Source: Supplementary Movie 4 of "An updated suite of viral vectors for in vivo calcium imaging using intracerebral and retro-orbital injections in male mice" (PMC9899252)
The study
The authors deliver genetically encoded calcium indicators to the mouse brain with PHP.eB AAVs, injected either into the bloodstream behind the eye (retro-orbital) or directly into the cortex (intracerebral). They compare indicators with and without peptide tags designed to keep them in the cell body.

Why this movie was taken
It is an example of one tagged indicator after intracerebral injection. Neurons in primary visual cortex (V1) express EE-RR-jGCaMP8s from a synapsin promoter; EE-RR is a soma-targeting peptide, and jGCaMP8s gets brighter when calcium rises. Single greyscale panel, in vivo two-photon imaging (920 nm) through a cranial window; mice were awake, head-fixed and on a running wheel. Images were acquired at 30.9 Hz and the video is averaged across 20 frames; whether this is a running average, and the real time per movie frame, are not stated. Depth, scale, weeks after injection, and whether visual stimuli were shown are not given for this movie.

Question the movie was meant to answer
Where in the tissue is the indicator signal seen, how bright is it, and does it change over time?

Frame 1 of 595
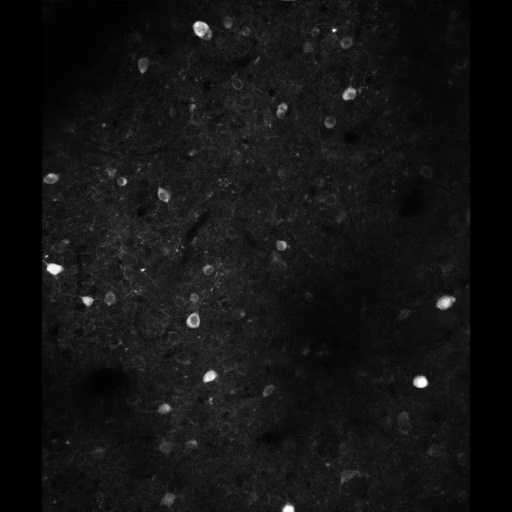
Cortical neurons in awake mouse V1 are carrying a virally delivered calcium sensor that reads out their spiking. When a neuron fires, calcium enters through voltage-gated channels, binds the calmodulin part of jGCaMP8s and raises its fluorescence; pumps and buffers then clear the calcium and the signal falls. In other work this sensor rises within milliseconds and decays more slowly, so averaging 20 frames will blur single spikes and favour bursts or sustained firing. The EE-RR peptide is meant to hold the sensor in the cell body, reducing contamination from surrounding axons and dendrites.

At the start, the sensor is concentrated in scattered somata, while the neuropil between them gives only a faint, grainy signal. Retention is incomplete, since short processes leave a few bright cells and small bright puncta lie between somata. Many neurons form rings around a darker nucleus, as expected for a mostly cytoplasmic sensor. A few are intensely bright throughout, which could mean high calcium, heavy expression, sensor in the nucleus, or display saturation; one frame cannot separate these. Unlabelled blood vessels probably make the dark streak and some of the dark patches. Whether the dim cells are silent or simply express little sensor depends on which ones change next.

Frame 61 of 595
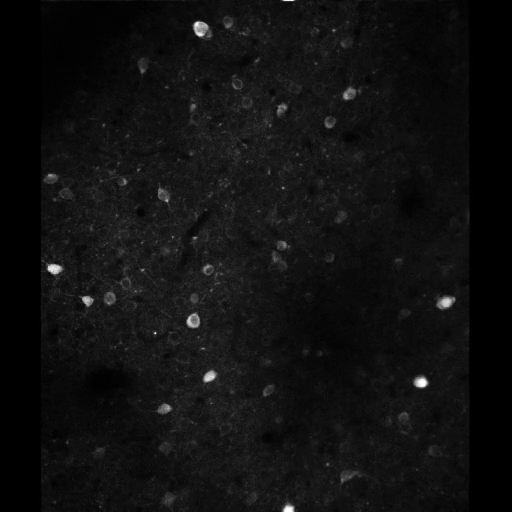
Individual V1 neurons are taking turns firing on top of one shared rise in activity. Neuropil first dims, then brightens by about a third near frames 17–28 and subsides to the end, as expected if many axons and dendrites take up calcium together and then clear it. Single cells keep their own schedule around it: two upper-central rings and one beside the central somata flare after the neuropil peak and fade, the latter next to a steadily dim neighbour, and a ring near the left edge appears only at the end. Because close neighbours change independently, calcium entry during each cell's own spiking, followed by clearance, is the likeliest cause. This partly answers the earlier question: some of the dim cells carry working sensor and were simply quiet.

The brightest somata show no such transients but dim together by roughly 5–20%, mostly in one step just past midway. A common step in widely separated cells fits a small shift of the brain in depth better than shared firing. Their steady high level could reflect heavy expression, raised resting calcium or tonic firing. Short process segments and puncta also flare and fade between somata, so some sensor outside the cell bodies probably reports local calcium, though the same shift may contribute.

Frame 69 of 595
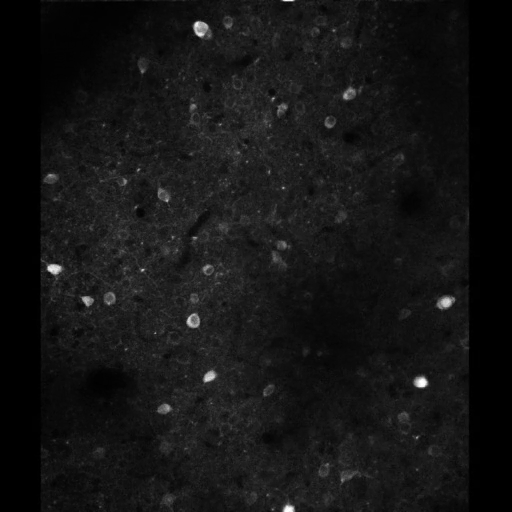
The local network shows another abrupt shared rise in activity. Neuropil falls to its lowest point near the start, then brightens by about 40% within roughly seven frames and is still bright at the end, and faint rings emerge within it. The rise spans the whole field, and is easiest to see on the left and through the centre where the neuropil is brightest. Many axons and dendrites are probably taking up calcium together, perhaps with a change in arousal, running or visual input, none of which is shown here. The brightest somata change by only a few percent and the vessels stay dark, so neither a gain increase nor a large focus change fits well, though out-of-focus somata may add to the glow.

Individual somata still diverge: one near the lower edge flares quickly into a visible ring and another toward the right appears, while several earlier rings fade, consistent with calcium clearance. The rise also suggests that EE-RR leaves enough sensor in processes to report population activity.

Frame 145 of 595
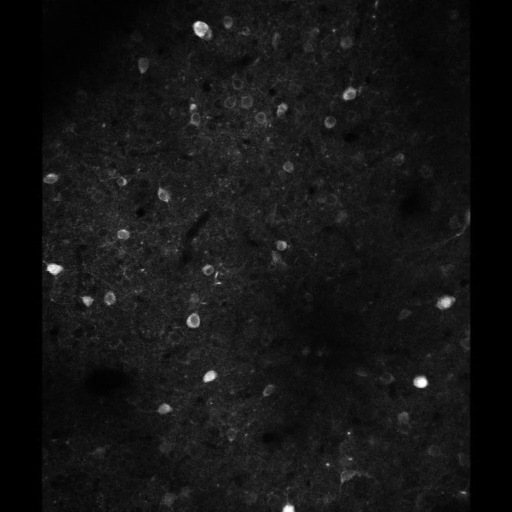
Shared neuropil activity stays high, with one partial lull about two thirds of the way through, and is back near its maximum at the end. Within it, neighbouring upper-central neurons brighten in staggered order: one ring peaks first, the one beside it joins and then outshines it, and a third, to the lower right, brightens as the first fades. These cells could share input or tuning, but one pass cannot establish that. A neuron left of the vessel brightens, partly dims and brightens again more than once, so calcium probably entered, was partly cleared and entered again, as expected from repeated bursts.

About a quarter of the way through, the brightest somata dim together by roughly 8–17% and then recover beyond their starting level, while the steady cell near the left edge and a central ring do the opposite and the vessel changes outline. Opposite changes in different cells fit a brief movement of the brain in depth better than a common calcium change.

By the end, short segments beside a central soma, puncta toward the lower right and a long dendrite-like process at the right edge stand out. Local calcium in processes still carrying sensor is likely: they brighten well after the depth excursion, while the brightest somata are fairly stable. A smaller focus change could still contribute.

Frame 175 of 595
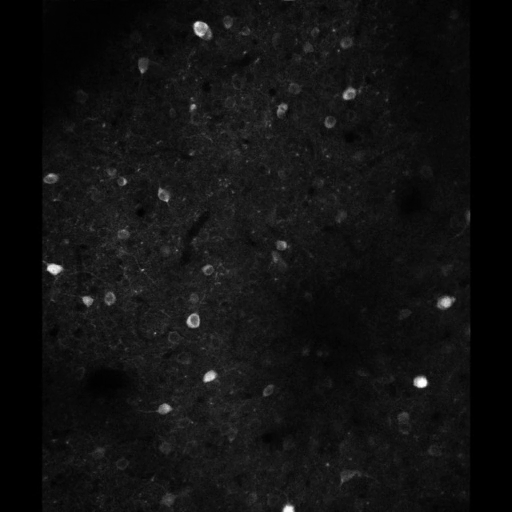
The shared activity now subsides: neuropil dims by about a fifth, mostly in the second half, probably as fewer axons and dendrites take up calcium. The upper-central neurons clear theirs at different times. The lower-right member of the group and a soma to its left dim first and are nearly gone by about halfway. The adjacent pair of rings each brightens slightly once more, the right one before the left, and both are faint by the end. Each cell probably stopped firing at its own moment, so any shared drive did not lock them together.

Other cells follow their own course: a new ring emerges left of the vessel midway beside a steady neighbour and persists, and faint rings appear in the upper and lower parts of the field. The repeatedly active neuron left of the vessel dims, brightens briefly and dims again, consistent with another burst.

The segments beside the central soma and the dendrite-like process at the right edge fade, while thin processes on two other somata become clearer. Local calcium changes could do this, but so could a slight focus shift. The brightest somata change by only a few percent overall, which argues against a large one.

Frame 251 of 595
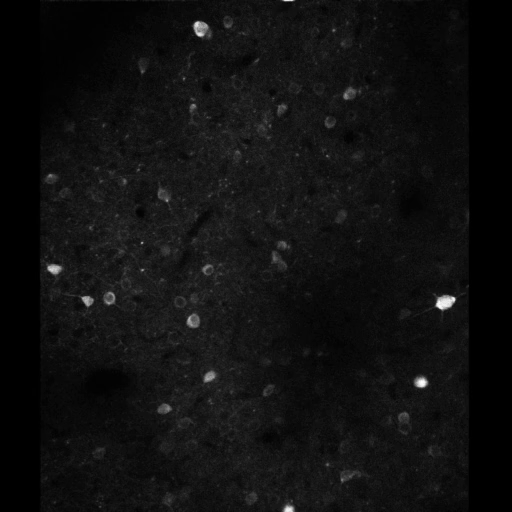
A large neuron near the right edge enters a strong calcium rise late in the interval. Its soma brightens by more than half within about ten frames. Its thin dendrites appear almost together with it, reaching half their rise only a frame or two earlier, and they have already lost more than half of their signal by the end while the soma stays bright. A burst, with spikes invading the dendrites and opening their calcium channels, is the likeliest cause. The soma below it changes by only about a tenth around the event, so gain or focus fits poorly. This cell was among the persistently bright ones, so that group is not uniformly unresponsive. Its dendrites also show that EE-RR leaves working sensor outside the soma.

Before and around this, the brain probably drifts slowly in depth: the other brightest somata lose roughly 8–30% together and the unlabelled dark line near the left edge blurs. Several upper neurons dim too, which could be the same drift.

Neuropil rises twice, first moderately near the middle of the interval and then more sharply as the large neuron begins to respond, and falls after each. A ring emerges beside the central somata with the second rise and fades. A curved process in the upper left flares and fades, with calcium and focus both possible.

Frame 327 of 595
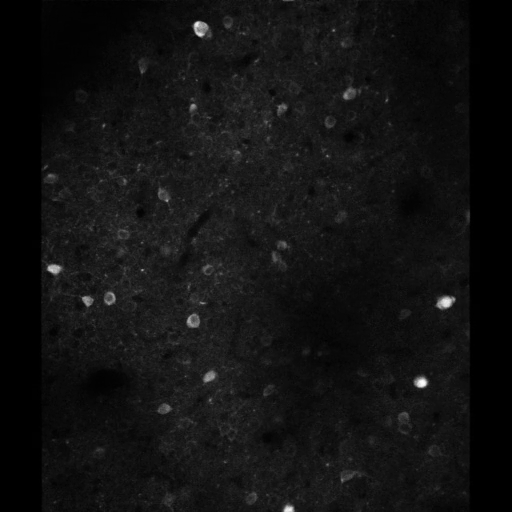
The large neuron near the right edge clears the calcium from its burst in two steps: its dendrites fade within the first few frames, whereas its soma falls slowly, losing half of its rise only about two thirds of the way through and remaining clearly brighter than before the burst at the end. Thin dendrites probably clear faster because of their high surface-to-volume ratio. The slow soma could reflect prolonged calcium entry, continued firing or slow extrusion from a large cell body.

A ring beside the central somata flares to its brightest at the start and is dark by a third of the way. A neuron near the left edge flares briefly at the start and twice more late, so it probably fires in separate bouts. Neuropil brightens slightly at the start and more strongly midway, falls to a low, then rises abruptly in the last few frames, perhaps reflecting arousal or running.

A ring left of the vessel follows the two larger neuropil rises and vanishes between them, whereas the left-edge neuron flares out of step with them, so shared and private firing coexist. The other brightest somata remain at their reduced level, as if the tissue stays at the shifted depth.

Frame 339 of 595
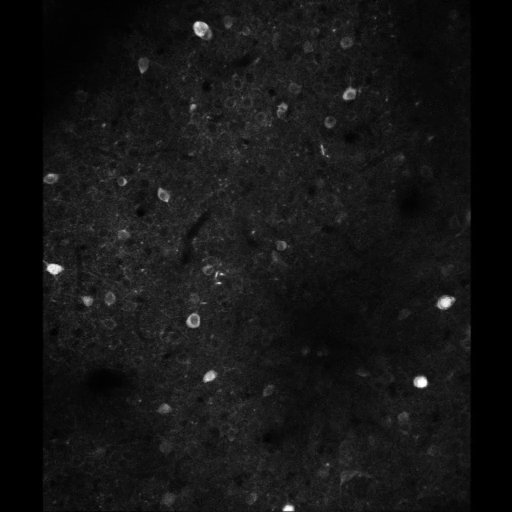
The cortex probably shifts in depth here while a shared rise continues, so the imaging plane cuts a different slice through the same neurons and calcium and focus changes overlap. The brightest somata across the field gain roughly 10–45% together, the unlabelled vessel becomes longer and more bent, and a dark line near the left edge sharpens; sensor signalling cannot reshape vessels. Over the same frames a lower-right soma thins to a broad outline and the pair of cells above it fades. The large right-edge neuron changes little. Running or a change in posture could move the brain this way, and in other work running mice show both depth motion and changed V1 activity [PMC7318612], but neither is shown here.

Neuropil brightens by a further tenth or so, and a soma near the lower edge that was invisible flares within the last few frames, so some neurons probably are firing. The one left of the vessel also brightens. Bright segments appear beside the central soma, one of them already visible at the start, before most of the shift; they probably belong to neurites holding sensor, and local calcium or the new plane could have made them visible.

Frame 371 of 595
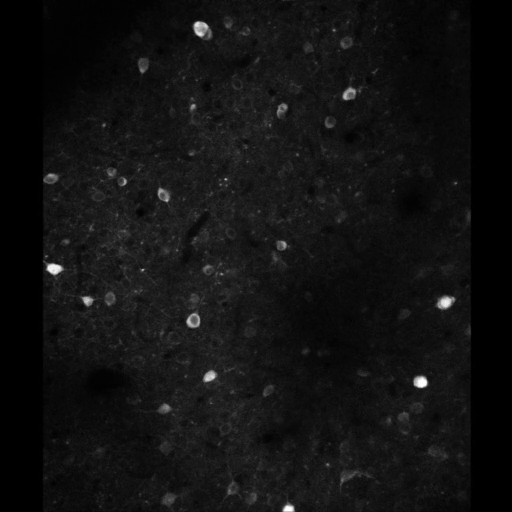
Some neurons finish one bout of calcium entry while others begin, and the tissue makes one brief excursion in depth. The brightest somata dim together by up to about 15% roughly a quarter of the way through, recover to a higher level by the middle, and end near where they began. The neuron left of the vessel brightens early, then fades steadily and is lost by the end while its near neighbours change much less, so a burst followed by clearance is likely. A soma near the lower edge toward the right follows the same course. A lower-central ring flares past the midpoint and fades, and another soma near the lower edge emerges with thin processes and persists, probably because sensor there extends into its dendrites.

The bright segments beside the central soma dwindle gradually, straight through the excursion and the recovery of the brightest somata. That course fits local calcium being cleared from neurites better than a focus change alone. Late rings beside the steady cell farther left of the vessel appear once the plane has settled, so firing and a new slice through those cells are both possible. Neuropil stays high through the first half, then dims by about a quarter, probably as population activity falls.

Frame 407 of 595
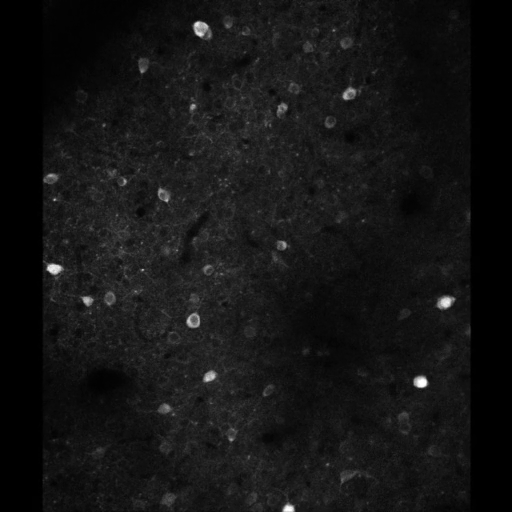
The local network enters another shared rise in calcium, and a change in focus explains only a small part of it. Neuropil dims slightly at first, then brightens by about 40% over roughly the last third and is still bright at the end. The vessel keeps nearly the same outline throughout, so calcium entering many axons and dendrites together is likely, perhaps through arousal, running or visual input. Out-of-focus somata may still contribute.

As the neuropil rises, faint rings emerge among the upper neurons, one appears near the dark upper-left margin, and a lower-central soma brightens. Other cells go the opposite way: one of a close pair left of the vessel dims while its partner persists, and the soma near the lower edge fades along with its processes, consistent with clearance. Individual firing therefore continues within the shared rise. The brightest somata dip by roughly a tenth before the rise and then recover, much less than the neuropil gains, so a small depth change probably adds to it without causing it.

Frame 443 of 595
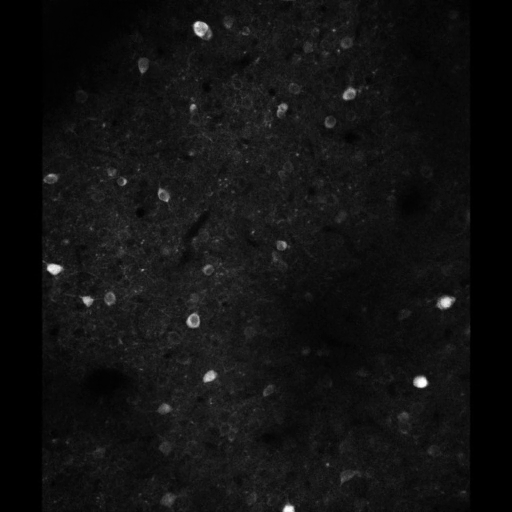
The shared rise ends, and the network returns to a quieter state. Neuropil on the left and through the centre stays bright briefly, then dims progressively to its lowest level at the end, as expected if axons and dendrites clear calcium while population firing falls. The vessel keeps nearly the same course, though its lower end becomes less distinct, so a small focus contribution remains possible. The brightest somata change little, which argues against a general loss of signal.

Individual neurons still fire briefly during this decline. Left of the vessel, one soma brightens early, its neighbour forms a ring as the first begins to fade, and the second then outlasts it before disappearing. Later, two adjacent rings light up together in the upper centre and fade by the end, perhaps through shared input. The lower-central soma that brightened during the previous rise dims before midway, consistent with clearance. Falling neuropil activity therefore does not mean that every nearby cell falls silent at once.

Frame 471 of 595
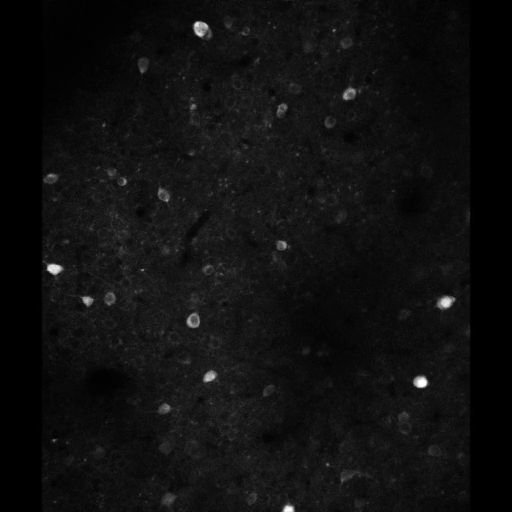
The network settles further into a quiet state while single neurons still fire. Left of the vessel, a soma that was barely visible becomes a distinct ring within the first few frames, its left-hand neighbour shows a fainter ring slightly later, and both fade to near background in the second half. The fast rise and slower decline fit a burst followed by calcium clearance. The steady cells below them hardly change, so a common gain change fits poorly.

Neuropil on the left and through the centre holds at first, then dims below the level where the last interval ended, probably as fewer axons and dendrites are active. Several upper neurons and the ring near the dark upper-left margin also fade. The vessel keeps its course, but a lower-right soma thins to an outline, a dark line near the left edge sharpens midway, and the brightest somata lose between almost nothing and about 15%, so a small depth shift probably contributes to some of the dimming.

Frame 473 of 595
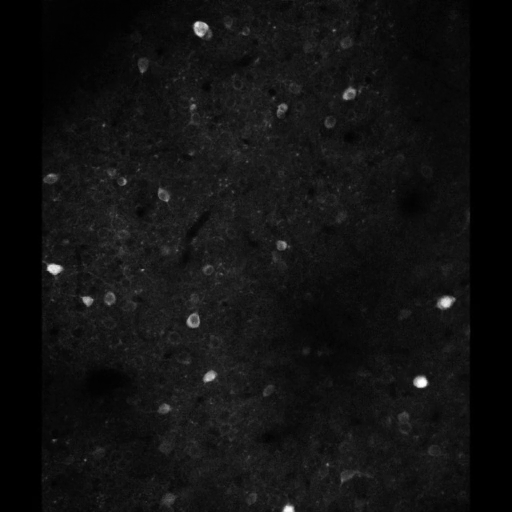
A new shared rise in calcium is beginning. Within these two frames neuropil across the field brightens by about 13%, having just reached its lowest level, while the brightest somata change by only about a percent, so neither gain nor a large depth shift explains it. The sharpest local gains are in a soma near the lower edge, a faint ring just right of the steady soma near the left edge, one of the bright paired somata in the upper centre and the neuron left of the vessel, as expected if these cells start to take up calcium together with many axons and dendrites.

The unlabelled dark line near the left edge sharpens slightly, so a small depth change may be starting too. Two frames cannot show whether the new rings will follow a burst-like rise and decay.

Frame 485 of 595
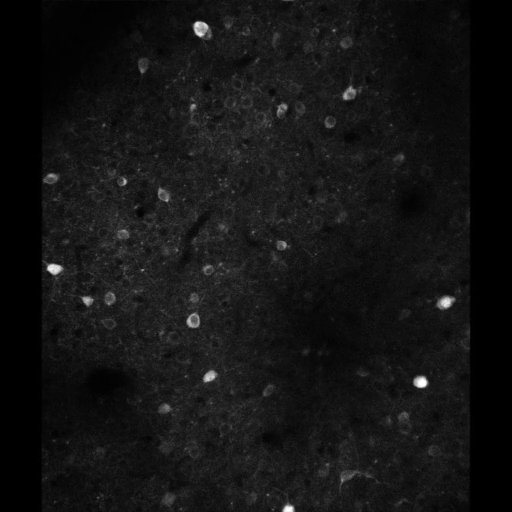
The shared rise continues, and single neurons fire within it. Left of the vessel, one soma goes from barely visible to a clear ring within the first few frames, peaks around midway, then dims gradually while staying visible, and a soma near the lower edge flares over the same frames. These quick rises and slower declines fit bursts followed by calcium clearance. Neuropil brightens by about a fifth, most of it early. Several faint rings emerge among the upper-central neurons in the second half, including one beside the bright paired soma, perhaps through shared input.

A brief depth movement accompanies this. The brightest somata dim together by roughly 3–14% in the first half and recover by the end, while the steady soma near the left edge does the opposite and the dark line there blurs and sharpens again. Brain movement and network activation together would fit a bout of running, which is not shown. The ring just right of that steady soma begins to fade while the brightest somata are still dimmed, which slightly favours brief calcium entry over focus. Fine processes sharpen near the bright left-edge soma and around the lower-right neuron, whose branching dendrites evidently hold sensor.

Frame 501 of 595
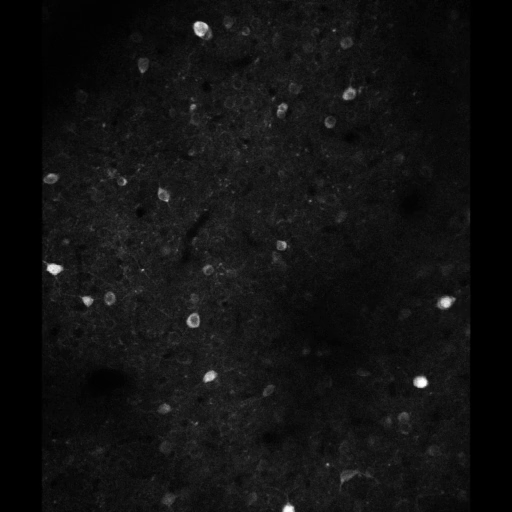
The weak shared rise ends and calcium clears from both somata and neuropil, returning the network to quiet. The neuron that burst left of the vessel continues its slow decline, then drops more steeply around midway and is lost soon after, while the steady cells nearby keep their brightness. The upper-central rings fade at different times: one below the group stays distinct past midway, and the ring beside the bright paired soma outlasts most others before nearly vanishing. These cells probably stopped firing separately despite any shared input.

Neuropil on the left and in the upper centre dims mainly in the second half, as expected if fewer axons and dendrites are active. The vessel keeps its course and the brightest somata hold steady, so focus or general signal loss explains this poorly. A punctum right of centre brightens early and then weakens, perhaps from calcium in a bouton or dendrite. The lower-right neuron's branches become less distinct by the end, which could be clearance or slight depth movement.

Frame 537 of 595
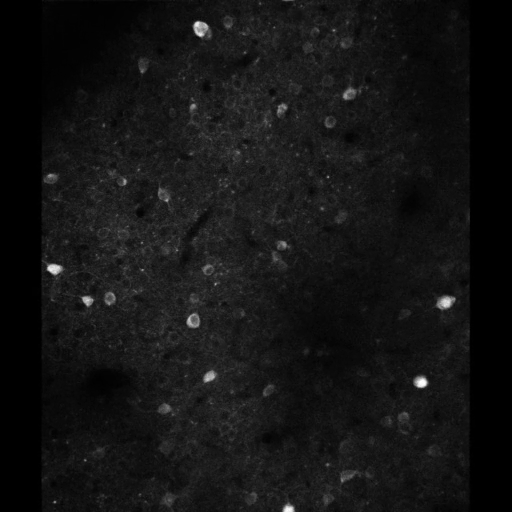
Two neighbouring neurons left of the vessel fire in two separate bouts, the second joining a new shared rise. Both go from background to clear rings within the first few frames; the right-hand one fades sooner, the left-hand one lingers faintly, and both return at the end. The first bout comes with quiet neuropil and an unchanged vessel, so bursting followed by clearance is likely.

Small puncta flare singly: one beside the pair, then one right of the vessel's upper end, and later one below the central ring soma. Each brightens abruptly and then weakens, perhaps reporting calcium in boutons, spines or short dendrite segments that retain sensor.

Neuropil on the left and in the upper centre brightens only in the last few frames, with faint rings among the upper neurons, as in earlier shared rises. However, the dark line near the left edge fades, new dark gaps open, and the lower-right neuron changes outline, so a depth shift probably contributes, including to the pair's return. The brightest somata stay nearly constant.

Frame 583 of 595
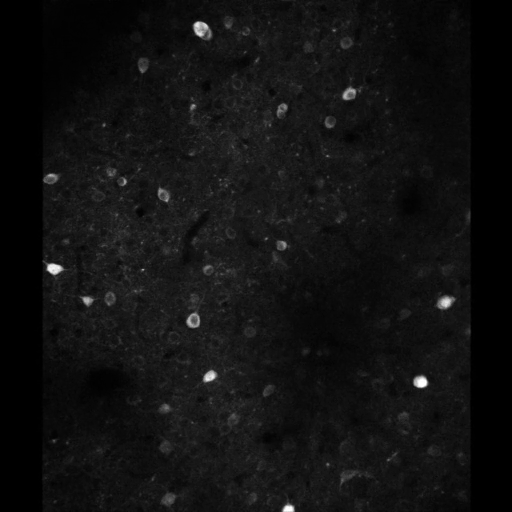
The shared rise peaks and then ends, leaving the network quiet. Neuropil brightens further early on, holds until about midway, then drops to a low level by the end, apart from one small rebound, probably as fewer axons and dendrites take up calcium. Left of the vessel, the right-hand neuron of the pair quickly becomes a bright ring and its left-hand neighbour rises more modestly; both peak near midway and drop steeply together. The shared activity therefore recruits close neighbours unequally.

Just before midway, the brain probably makes a brief, sharp excursion in depth: most of the brightest somata dim together, by up to about a fifth, and recover within some ten frames, while the steady cell near the left edge brightens and fades in mirror image. A ring in the upper right-centre and the right-edge process flare around this time, then fade while the brightest somata stay high. A brief calcium rise is therefore plausible for both, though the excursion may have helped reveal them.

In the second half the plane settles at a different depth: the dark line near the left edge sharpens and the vessel becomes wider and more bent. Rings beside the steady cell farther left and a ring right of the vessel become clearer then, as the neuropil falls, so they are probably newly in focus rather than newly active.

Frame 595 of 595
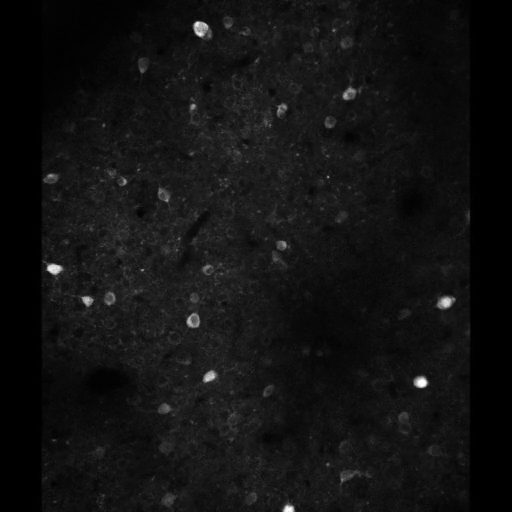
The brain probably shifts back in depth, and a weak shared calcium rise may be starting as the movie ends. In the first half of the interval most of the brightest somata dim together, by up to about a fifth, and then partly recover, while the unlabelled vessel narrows and straightens and the dark line near the left edge softens. Over the same period the rings beside the steady cell farther left and the ring right of the vessel fade. Their loss as the shift reverses supports the view that they had come into focus rather than fired.

Neuropil dips slightly, then brightens in the second half, probably through calcium entry into many axons and dendrites, though the new plane may contribute. A punctum right of centre flares by midway and then weakens, perhaps reporting calcium in a bouton or spine; small structures like these can also brighten and dim when the brain moves by a few microns [PMC7318612].

Overall, EE-RR leaves the strongest signal in cell bodies, with enough sensor in processes to report weaker, changing neuropil activity.

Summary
V1 neurons carry jGCaMP8s, which brightens as spiking lets calcium in and dims as pumps and buffers clear it. Times are frame numbers because real time is not stated. Single neurons fire throughout, often independently of close neighbours. Shared rises in neuropil overlap this firing and span the field, though they are easiest to see on the left and in the centre. The largest add about 30–50% within roughly 7–20 frames: at 17–28, 63–70 (then sustained until about 170), 395–411, 466–486 and 531–547. Smaller or less sharp ones peak near 206, 238, 284 and 343, and one may be starting at 595. Arousal, running or visual input could drive them, but none is shown. Upper-central neurons light in staggered order by 145 and clear at different times by 175. A large right-edge neuron has a strong rise in soma and dendrites at 235–245; its dendrites fade quickly, while its soma is still elevated at 327. The tissue probably also moves in depth: most of the brightest somata dim and recover together, with vessel and dark-line changes, briefly near 90, 346, 478 and 556 and slowly from about 190 to 340. Some apparent activity is therefore focus.

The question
The movie answers this partly. Signal is strongest in scattered somata, many ringed around a darker nucleus, with weaker signal in neuropil, puncta and some processes (frames 1, 175, 485). Brightness varies widely: a few somata are intense throughout, many are dim, and some are visible only when active. It does change over time: the neuron left of the vessel is near background at 1, clear at 175 and 485, and gone at 595, while neuropil rises by 407 and falls by 443. Absolute brightness, response size and kinetics cannot be judged, given the display scaling, frame averaging and missing time base. The movie cannot show how much EE-RR improves soma targeting, and the paper's untagged companion movie uses a different sensor variant and injection route.

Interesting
First, the brightest somata, apart from the large right-edge neuron, show no clear burst-like transients, yet their brightness varies together by about 15–40% over the movie. I am confident that they covary, and fairly confident that depth movement is the cause, because other cells change in the opposite direction and unlabelled structures change with them. Why they are so bright is open: heavy expression, raised resting calcium or tonic firing. Display clipping affects few of their pixels, so it is unlikely to be hiding large changes. A co-expressed calcium-insensitive marker, plus cell-attached recording, would separate these.

Second, neuropil rises recur while neighbouring somata diverge, as in the pair left of the vessel (501–583). At 63–70 the neuropil gains about 40% while the brightest somata change by only a few percent, so focus cannot explain every rise. Other rises, near 235, 327–340 and 475, come with depth movement, which would fit running. My confidence in a real shared signal is moderate to high, and in its cause low. Recording running and pupil size, with a static marker and volumetric imaging, would test this.

Third, the right-edge neuron's dendrites lose half of their rise within about 8 frames of their peak, whereas its soma takes nearly 60. I am confident of this difference, which fits faster clearance in thin branches. The dendrites also lead the soma on the way up, but by only one to three frames, which temporal averaging could distort. Fast unaveraged imaging of soma and dendrite with somatic recording would test it.

